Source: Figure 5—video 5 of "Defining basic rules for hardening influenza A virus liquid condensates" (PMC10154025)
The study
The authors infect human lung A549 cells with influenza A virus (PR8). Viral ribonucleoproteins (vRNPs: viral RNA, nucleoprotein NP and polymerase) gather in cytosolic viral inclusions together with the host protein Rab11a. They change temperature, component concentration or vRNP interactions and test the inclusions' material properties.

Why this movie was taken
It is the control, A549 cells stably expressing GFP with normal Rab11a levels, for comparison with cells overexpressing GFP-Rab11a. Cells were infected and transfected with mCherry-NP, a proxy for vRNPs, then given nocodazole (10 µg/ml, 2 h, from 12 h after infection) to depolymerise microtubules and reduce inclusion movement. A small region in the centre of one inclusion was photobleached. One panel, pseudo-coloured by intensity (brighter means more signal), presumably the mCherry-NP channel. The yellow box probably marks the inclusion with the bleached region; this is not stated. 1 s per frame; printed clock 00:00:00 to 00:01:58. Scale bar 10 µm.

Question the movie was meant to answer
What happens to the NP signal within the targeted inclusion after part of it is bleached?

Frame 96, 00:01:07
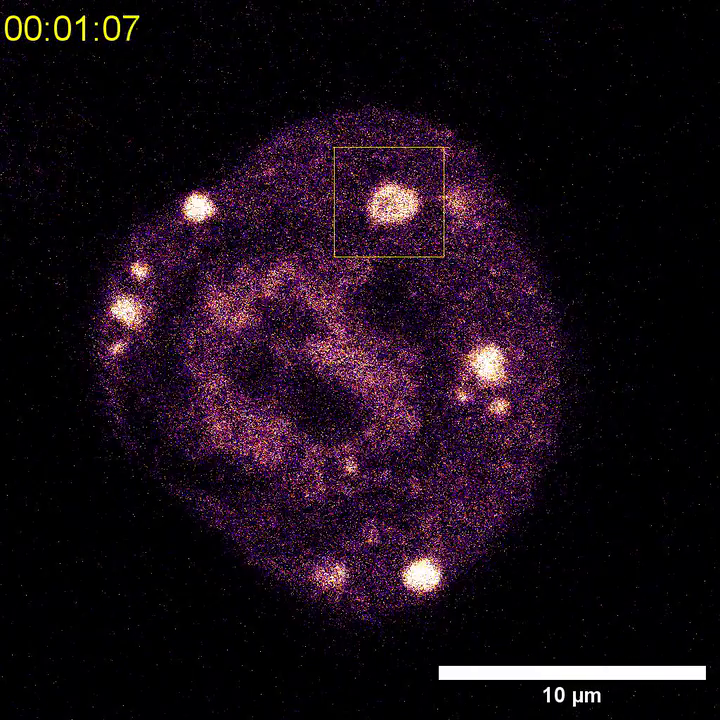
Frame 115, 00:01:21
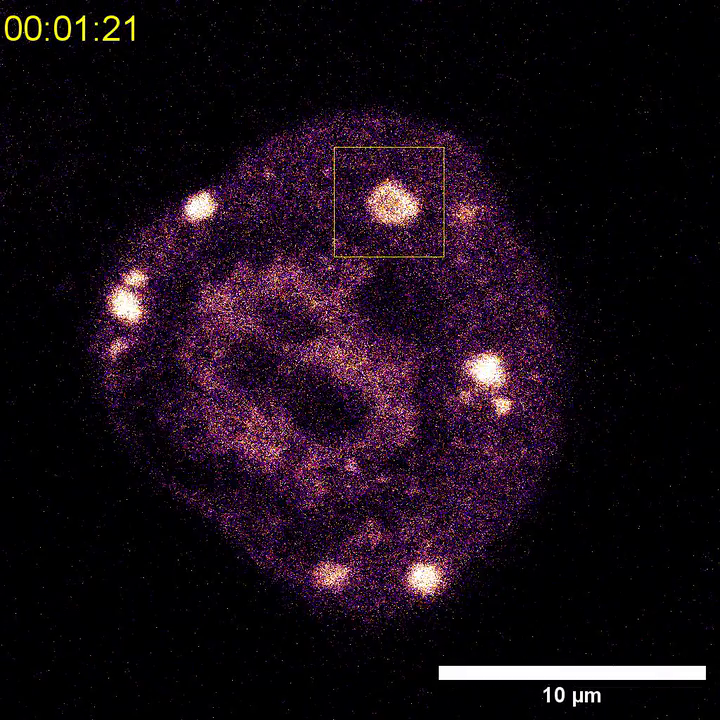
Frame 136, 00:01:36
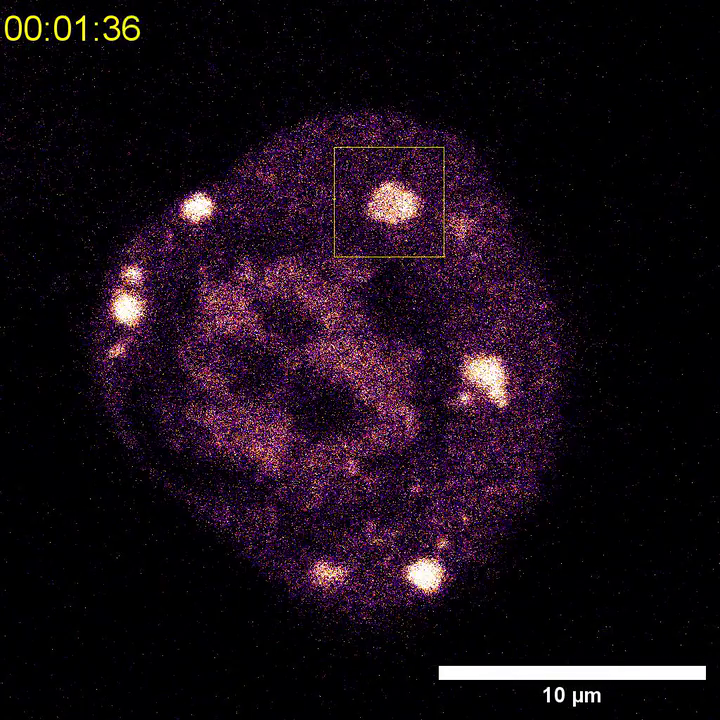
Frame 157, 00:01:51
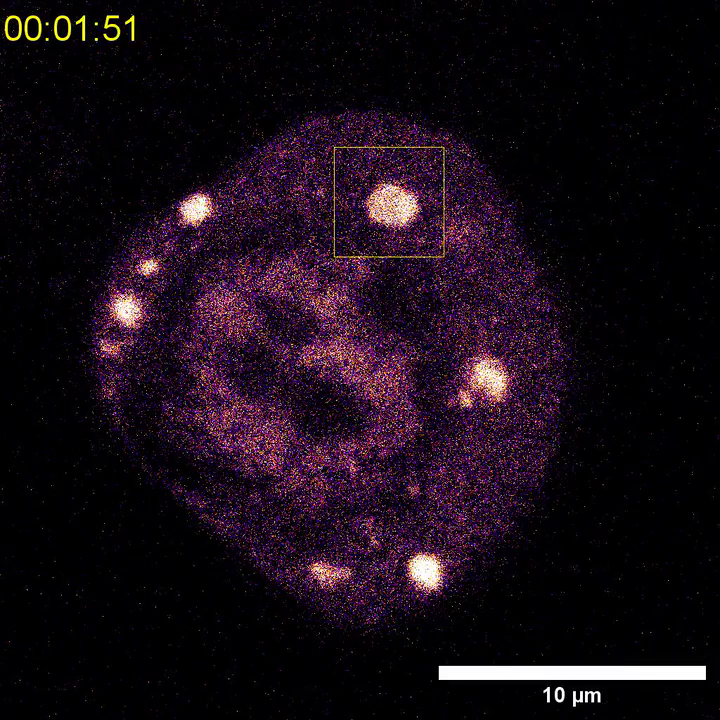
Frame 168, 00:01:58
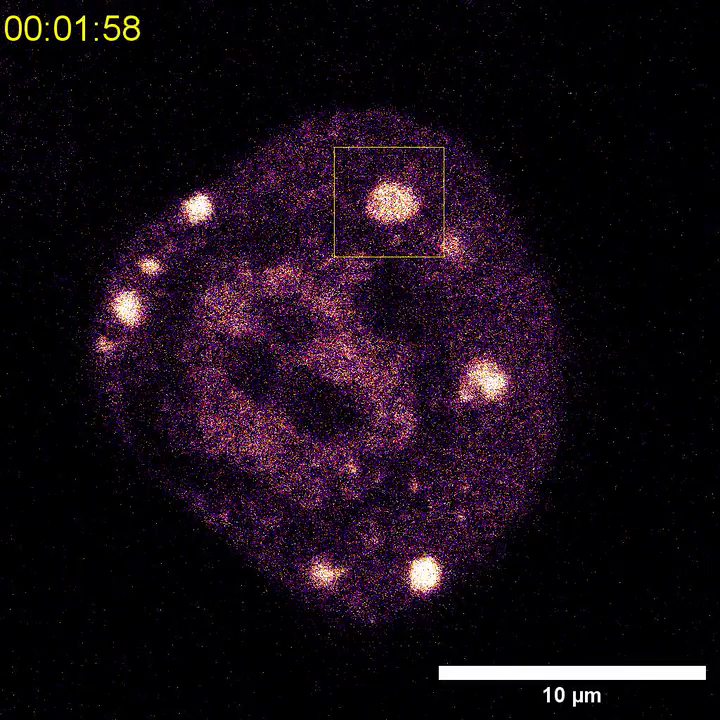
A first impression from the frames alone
A small inclusion apparently fuses with a larger one without microtubules, and the joined body rounds up over tens of seconds. Seen: the outer punctum brightens and closes in from about 55 s. NP signal bridges it to the large inclusion at about 87 s, the pair is a teardrop at 90-98 s, and the tail shortens to a blunter body by about 107-111 s. The large inclusion also shifts about half a micrometre toward the punctum's side between about 64 and 100 s, so the approach is partly mutual. Inference: slow liquid coalescence. The roughly 20 s rounding time is an independent clue to viscosity, from the same cell as the slow bleach recovery. The body dims at the same time, so tilt or loss of focus may explain part of the shortening.

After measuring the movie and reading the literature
Flu virus droplets appear to merge without microtubules
In one flu-infected cell treated with nocodazole to break down its microtubules, a small viral droplet moves up to a larger one and seems to join it, but the later rounding could equally be the small end leaving the focal plane, and fusion under this drug is already in print.

Influenza ribonucleoproteins gather in liquid-like inclusions that normally collide, fuse and round up. This cell had nocodazole, according to the legend; no tubulin channel checks it. The first reader saw a small punctum join a large inclusion and the joint body round up.

What the claim most needs cannot be run: content mixing and depth. The substitute test, simulation, came out against the rounding. Fading only the small end of the 98 s image reproduces the final outline (aspect ratio 1.25 against 1.26, area 1121 against 1080 px), and that end really does fade far more than the large inclusion's core. The late rounding can therefore be the small end leaving focus.

The approach and joining are there, in one event. After removing repeated frames, the centres close from 2.16 µm at 60 s to 1.13 µm at 88 s, and the neck fills to 0.93 of the punctum peak by 88 s. The body then shortens from 2.45 to 1.60 µm and its aspect ratio falls from 1.77 to 1.24; only the fall to 1.57 comes before the dimming. Uniform dimming and plain blur do not reproduce it. Two overlapping spots, however, fit to the end about as well as one ellipse or better.

Two details of the first reading fail. The large inclusion moves only about 0.25 µm before contact, no more than its own jitter. The rounding time is not 20 s: it is 32-38 s if the plateau is assumed, otherwise unconstrained.

Of 3 close pairs in this cell, 1 stays joined; another touches for about 13 s and separates, and a satellite stays beside the large inclusion unmerged. Fig5-video6, nocodazole with extra Rab11a, gives the clear case: two inclusions merge and round from 3.0 to about 1.2 with a time constant of 4.7 s, although its signal also falls. A pair in fig6-video9 touches without merging. So 2 of 5 contacts examined stay joined and 1 of 5 clearly rounds.

I infer probable coalescence here (65%), with the slow liquid relaxation unproven. The source paper uses this movie only for bleaching crops and measures 5.8 s relaxation in DMSO. Alenquer 2019 already presents fusion and fission under nocodazole as greatly reduced. This is one more example of a known behaviour; whether relaxation time varies under nocodazole needs many events imaged in depth.

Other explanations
1. Punctum end tilts or moves out of the focal plane, with or without merging: about 45% for the shortening after 98 s. For: the end-fade simulation matches, the P end dims far more than the B core, and P had already changed brightness on approach. Against: P-end dimming would also follow if its material flowed into B; the earlier shortening is at nearly steady total signal.
2. Overlap or docking without merging: about 30%. For: two unchanged spots fit as before contact to about 99 s (residual 11.6-12.4 against 11.4-12.4); 2 of 3 close pairs in this cell do not merge. Against: neck filling. The later failure of the rigid model (13.4-16.0) coincides with dimming and is not evidence for fusion; that model also overpredicts total signal before contact (353 against 245), so it is a weak test.
3. Uniform dimming or whole-field defocus: under 10%. Simulations disagree with the data; two other inclusions do not dim at that time.
4. Drift, repeated frames, display scaling: under 3%. Clipping limits amounts only.
5. Movement by residual microtubules or the ER: not testable, no such channel.

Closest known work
Nearest: PMC6456594 (Alenquer 2019), opened at keyword passages: live frames and movies of influenza inclusion fusion/fission with and without nocodazole; the drug 'greatly reduced' both; untreated inclusions regain a round shape. Same: fusion/fission of these inclusions imaged under nocodazole. Differs: drug from 4 h; no relaxation time under the drug in the passages read. Its movies were not viewed. Left as new: only one more example with a time course, and an unproven slow relaxation.
PMC10154025 (source), opened: 5.8 s relaxation in DMSO.
PMC10695400 (2023), opened at keyword passages: fusion/fission on the ER; nocodazole gives larger, low-motility inclusions; no fusion timing under nocodazole in passages read.
PMC5498545 (Negri bodies) and PMC8514506 (condensate fusion dynamics): abstracts only.

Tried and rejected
Crops that cut off the large inclusion or clipped the fig5-video6 pair were redone. A mask including satellite S gave falsely round shapes (1.05-1.18) after 100 s; S was masked. Rejected: half-micrometre mutual approach; a 20 s time constant; the neck ratio, additive area or rigid-model failure as proof of fusion; plain blur or uniform dimming as the cause of shortening. Viscosity not calculated: clipped signal, unequal sizes, one plane, fading end.

